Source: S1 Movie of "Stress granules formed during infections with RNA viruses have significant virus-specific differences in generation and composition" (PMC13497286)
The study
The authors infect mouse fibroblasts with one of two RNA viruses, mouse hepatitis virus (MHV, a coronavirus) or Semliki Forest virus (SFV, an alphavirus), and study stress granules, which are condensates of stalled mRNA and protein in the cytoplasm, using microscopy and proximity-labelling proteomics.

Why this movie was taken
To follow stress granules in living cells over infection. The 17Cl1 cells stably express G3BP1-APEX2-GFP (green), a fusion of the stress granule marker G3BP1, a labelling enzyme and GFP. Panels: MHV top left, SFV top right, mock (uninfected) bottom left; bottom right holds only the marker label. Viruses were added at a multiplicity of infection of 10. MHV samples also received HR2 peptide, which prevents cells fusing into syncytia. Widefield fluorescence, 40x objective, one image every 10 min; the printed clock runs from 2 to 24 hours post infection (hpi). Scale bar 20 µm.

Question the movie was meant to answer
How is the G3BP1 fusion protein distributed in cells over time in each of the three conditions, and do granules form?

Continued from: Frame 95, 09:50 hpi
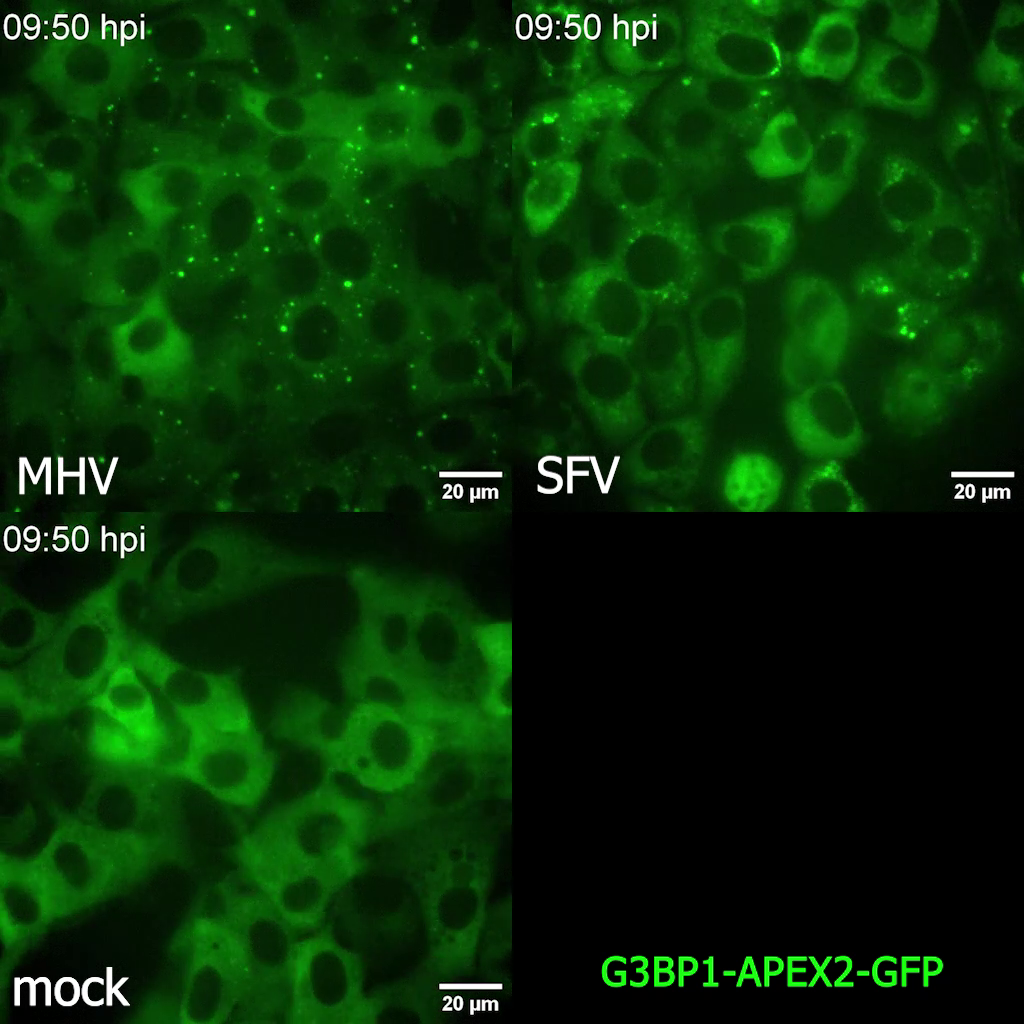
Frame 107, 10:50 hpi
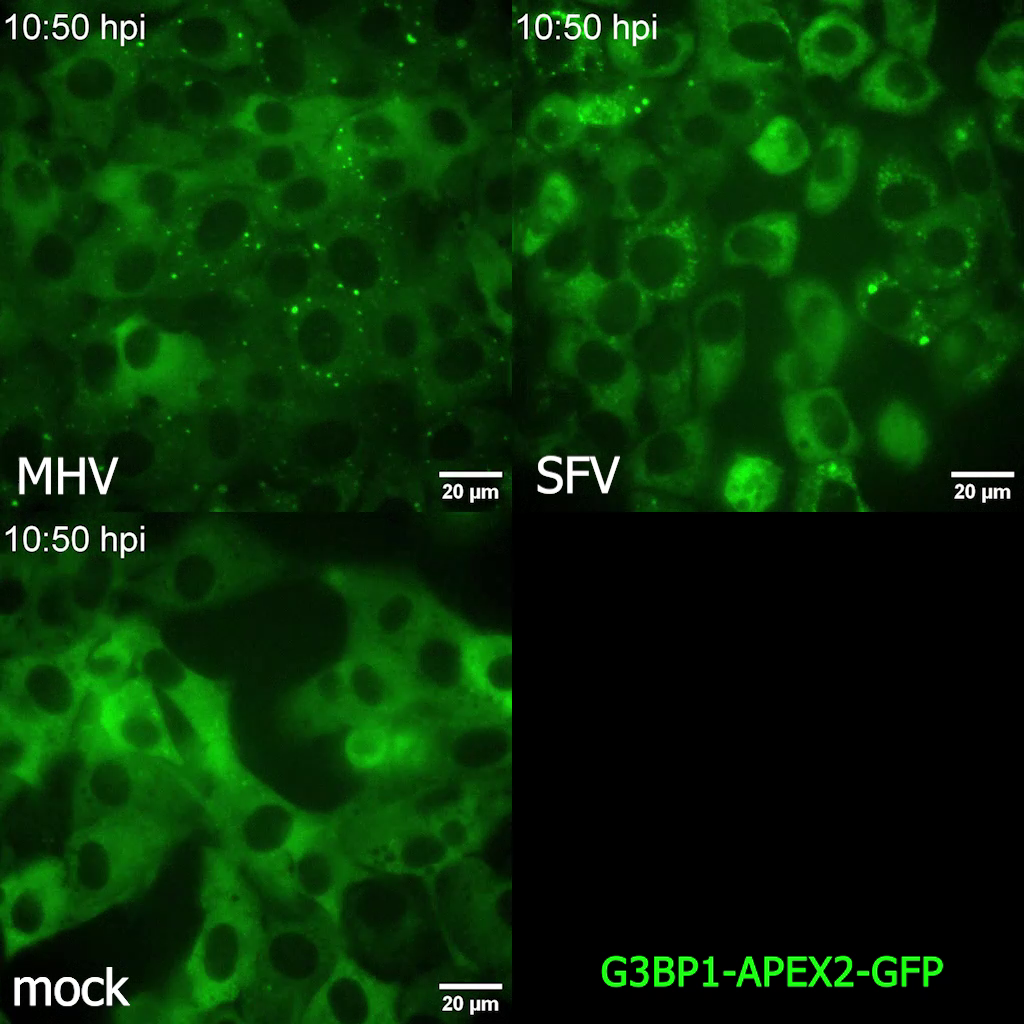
An uninfected cell divides, showing that the mock culture is still cycling. On the right of the open gap, it retracts and rounds by 10:10, and G3BP1 fills its former nuclear area, consistent with nuclear envelope breakdown. It elongates by 10:30 and forms two bodies by 10:40; a darker centre in one by 10:50 suggests that a nucleus is re-forming. It forms no visible granules. Rounding to separation takes about half an hour, whereas the SFV-infected cell has stayed compact for hours, further supporting degeneration.

The second contracted SFV-infected cell, toward the lower right, draws from a blurred star into a compact body by 10:50 and remains undivided, probably another cytopathic change. In surviving neighbours, small puncta encircle nuclei more distinctly, especially in the left-central cell. Their persistence fits durable nsP3–G3BP complexes, though the marker cannot prove this.

MHV-infected cells now show fewer granules, mainly among peripheral cells, with central ones retained. This supports gradual disassembly, perhaps as translation or signalling changes; shifting focus could contribute.

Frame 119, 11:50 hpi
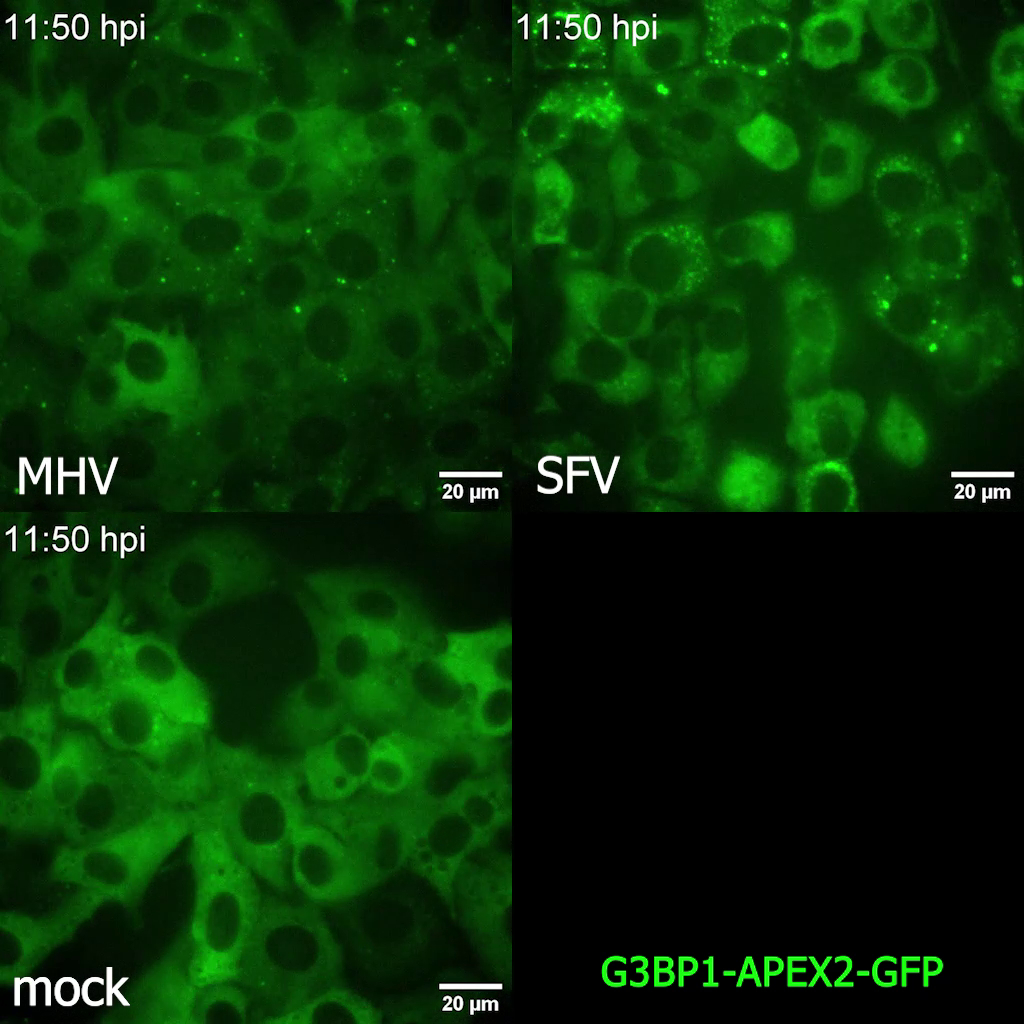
MHV-infected cells continue to dissolve their granules. Those left at 11:50 are fewer and mostly fainter, now in the central cells too, while G3BP1 stays dispersed around them. This strengthens the case for gradual disassembly, probably as stress signalling weakens or less free mRNA remains available. It does not prove that host translation has recovered, since coronavirus proteins can also block translation or degrade host mRNA.

SFV-infected cells extend the finer assembly. A cell at the top that was mostly smooth at 10:50 has many small puncta around its nucleus and along its edges by 11:40, while the left-central cell keeps its perinuclear set. Late recruitment plus persistence fits accumulating nsP3–G3BP complexes. Both rounded cells remain compact and undivided.

In the mock culture, both daughter cells exclude G3BP1 from re-formed nuclei by about 11:10 to 11:20, then flatten. One also has a small dark body, either a micronucleus or a vacuole. Neither forms obvious granules, so division completes without a visible stress response.

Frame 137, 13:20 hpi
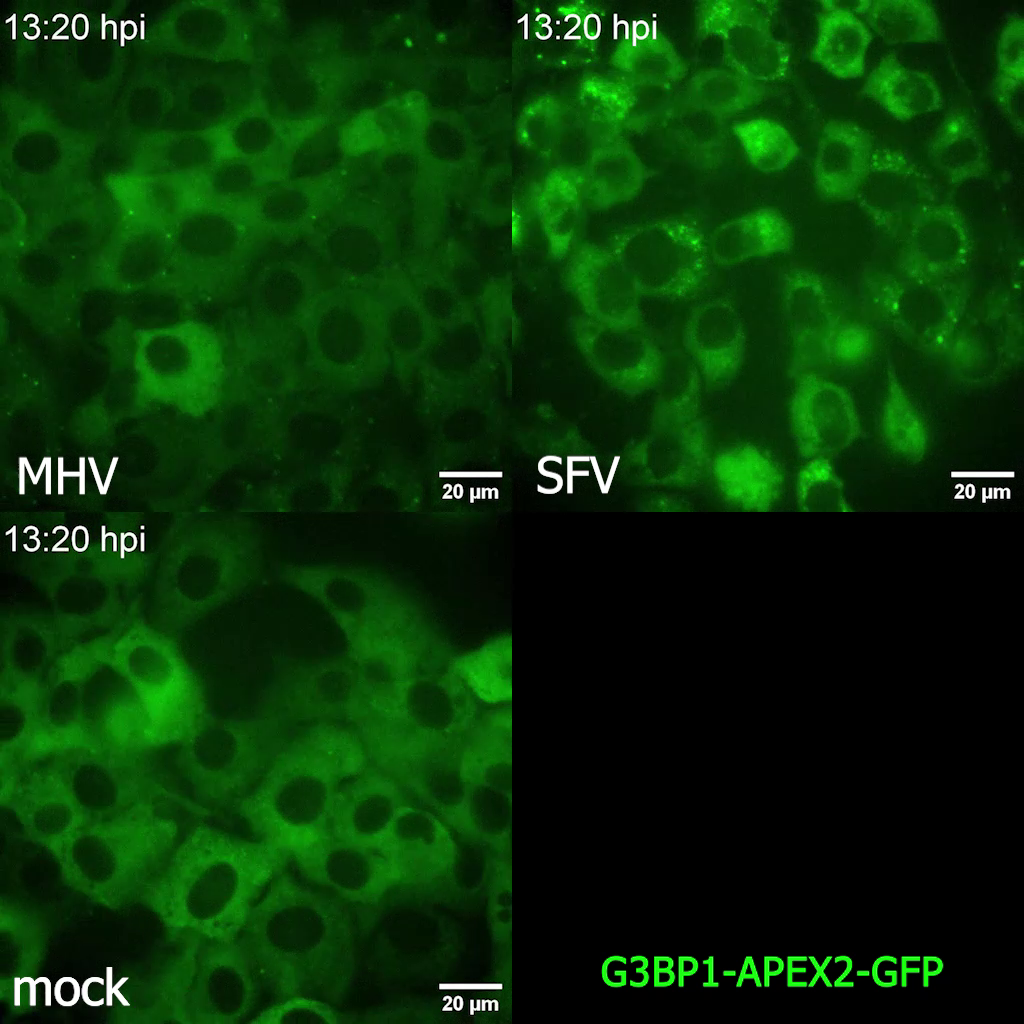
MHV-infected cells have now almost completed granule disassembly. The central cells lose their remaining puncta progressively, and by 13:20 G3BP1 is nearly smooth, apart from faint dots and a few bright spots at the upper right that may be unrelated aggregates. Nuclear outlines stay distinct, so defocus is an unlikely explanation. Weaker eIF2α signalling, adaptation or loss of free mRNA could each dissolve granules; G3BP1 cannot show whether host translation has resumed. The cells barely crawl, unlike mock cells, so losing the granules does not restore normal behaviour.

SFV-infected cells take a different course: the left-central cell and its neighbours to the right keep small puncta around their nuclei, and two large clumps in one right-hand cell give way to finer dots. That continues to favour durable nsP3–G3BP complexes over classical stress granules. A round, blurred body appears beside the elongated lower-central cell from about 12:30, probably a cell detaching. The lower-right rounded cell has become tapered, so it is not irreversibly rounded.

Mock cells crawl and overlap, and the daughters spread. A bright mock cell left of the gap holds a few fine puncta until about 12:40, after which a thicker cell overlies the area; there is no wider granule response.

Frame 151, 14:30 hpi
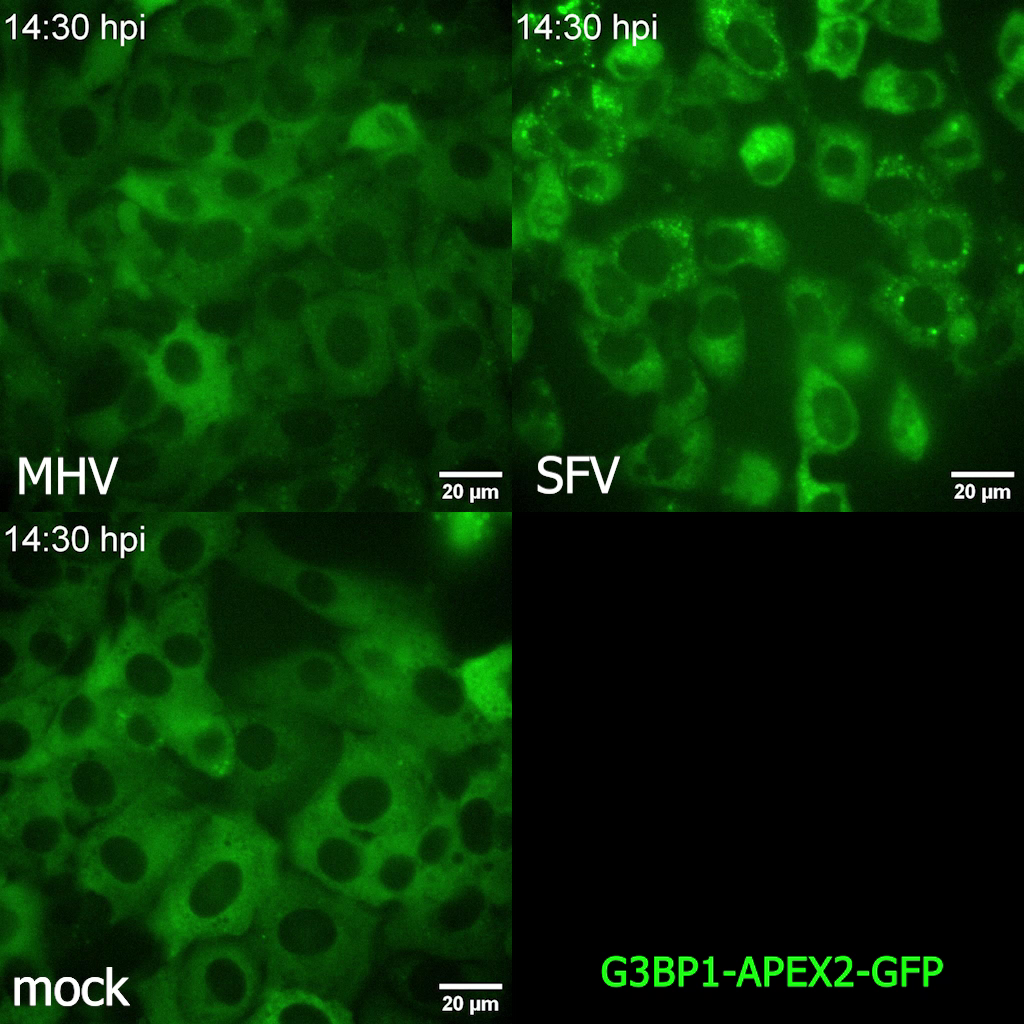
SFV-infected cells keep G3BP1 in the finer assemblies. The left-central cell and its right-hand neighbours hold small perinuclear puncta throughout, and a cell at the upper left shows an array of dots around its nucleus by 14:30, where bright, coarser material had lain. Hours of persistence continue to favour stable nsP3–G3BP complexes, though the marker cannot identify them. The rounded cell at the lower edge shrinks, dims and blurs, probably detaching as it degenerates.

MHV-infected cells stay almost smooth, with only faint or isolated dots. No second granule wave has begun, so disassembly appears lasting rather than a brief pause.

Mock cells close in on the gap, and a thick, elongated cell beside it flattens by about 14:20. Puncta then show in two cells with small nuclei nearby. Because fine puncta lay in this same area before a thick cell covered it, they were more probably uncovered than newly formed, although local stress remains possible. Mock cells are therefore not entirely spot-free, but show no population-wide response.

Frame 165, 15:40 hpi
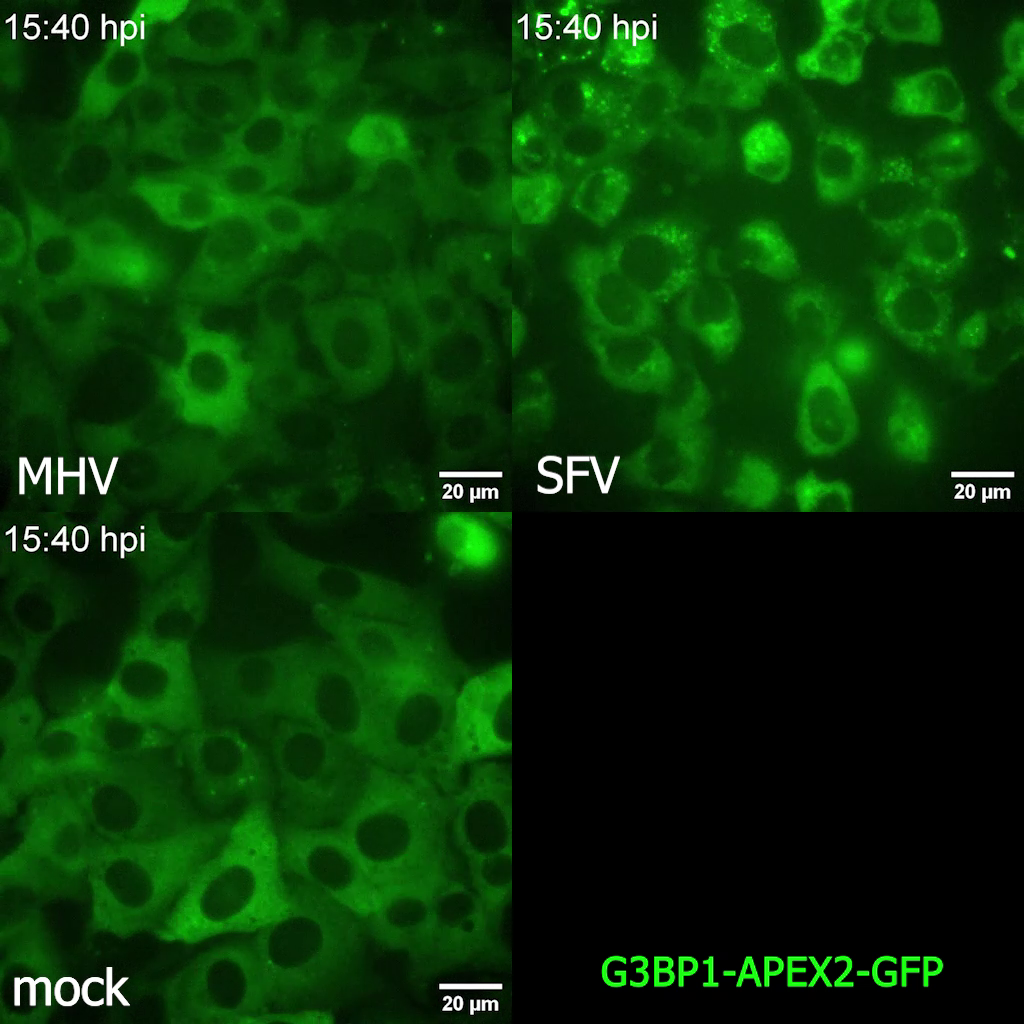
SFV-infected cells still hold G3BP1 in the finer assemblies, now for several hours. The left-central cell keeps its perinuclear puncta, and the right-hand cell that shed its coarse clumps loses its last larger dots, leaving mainly small ones around its nucleus by 15:40. This continues to favour durable nsP3–G3BP complexes over dynamic stress granules. Some cells change shape while others barely move: one near the centre draws into a crescent with a thin tail, a probable cytopathic change.

MHV-infected cells remain nearly smooth with isolated dots, so no second granule response starts. One bright cell toward the upper right rounds up and its nuclear outline fades, and a bright, blurred body appears left of centre from about 15:10; mitotic rounding, early death or lifting out of focus could each explain them.

In the mock culture, the two spotted cells keep their puncta for over an hour as one of them flattens, while neighbours stay smooth. A momentary focus change is therefore unlikely; local stress or stable fusion-protein aggregates remain possible without virus. A bright, rounded mock cell comes into view at the upper right by 14:40, sheds a few small bodies and stays compact without clearly dividing, so prolonged rounding does not by itself mark infection.

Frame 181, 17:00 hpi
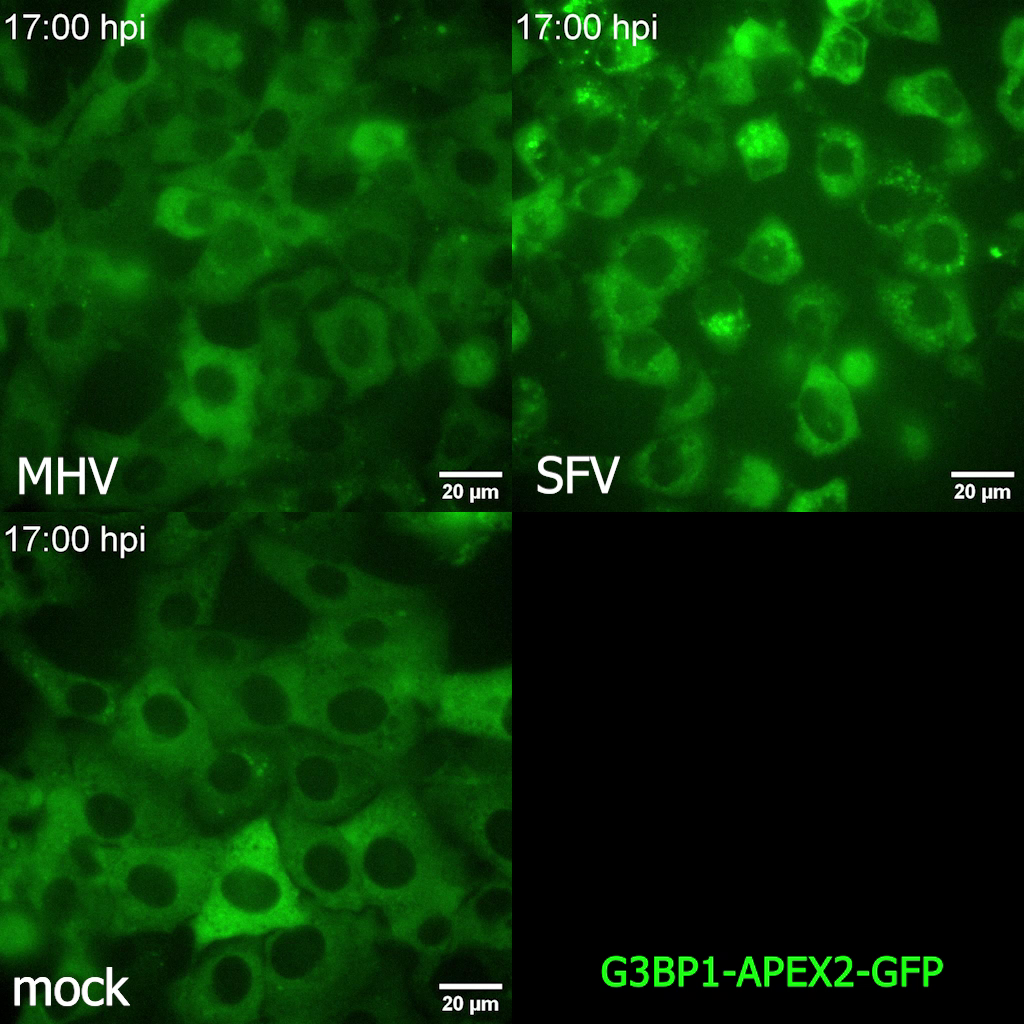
SFV-infected cells still hold G3BP1 in their finer assemblies. The right-hand group keeps clear dots around its nuclei, while the left-central cell's become less distinct, through partial dispersal or a focus shift. A cell below it gathers bright, grainy material into a compact cluster beside its nucleus, strongly by about 16:10, so distribution still varies from cell to cell. The central crescent pulls in its tail by about 16:30 and becomes a compact, angular cell with a visible nucleus; its area hardly changes, at about 180 to 210 µm², so it has neither collapsed nor spread again. The dotted cell at the top contracts around 15:50, and the lower-right one dims and blurs, probably lifting off.

MHV-infected cells remain nearly smooth. The bright compact cell stays undivided for 80 minutes, making ordinary mitosis unlikely, and a second compact cell appears at the right by about 16:30, perhaps late cytopathic change.

Mock cells crawl without a granule wave. One spotted cell holds its puncta beside the nucleus throughout, favouring stable fusion-protein aggregates or a local, lasting stress. The rounded mock cell at the upper right stays compact for about two hours before leaving view, so cell loss has some background rate without virus.

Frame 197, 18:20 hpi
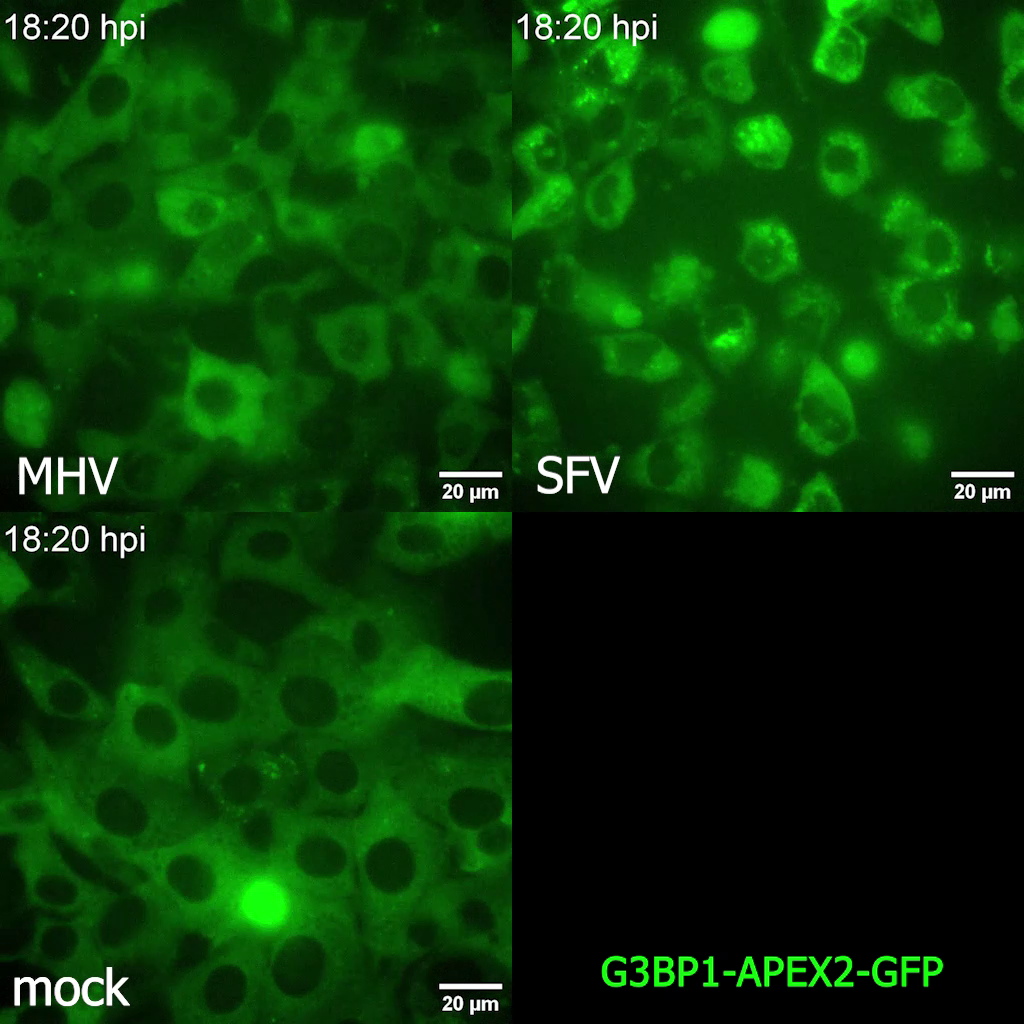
SFV-infected cells are now giving up their attachments in quick succession, probably as cytopathic damage reaches cells that had kept spread shapes. The left-central cell that held perinuclear puncta for hours contracts between 17:20 and 17:40 into a lobed body, which looks like apoptotic blebbing. The contracted top cell rounds into a smooth, compact body, and a dotted right-hand cell draws into a small mass. Other cells keep puncta around intact nuclei, so the finer assemblies, probably nsP3–G3BP complexes, last until cells collapse.

MHV-infected cells stay nearly smooth, with no second granule wave. Another compact, grainy cell appears at the lower left by about 17:10 and is still undivided after an hour, so it is more likely dying than dividing.

In the mock culture, one bright cell retracts over about 40 minutes, then G3BP1 fills its nuclear area by 18:00 and it is spherical by 18:20. This resembles the earlier division, so mitotic entry is likely, though death is possible until it separates. The spotted cell beside it keeps its puncta, now visible on both sides of the nucleus, while most neighbours stay smooth.

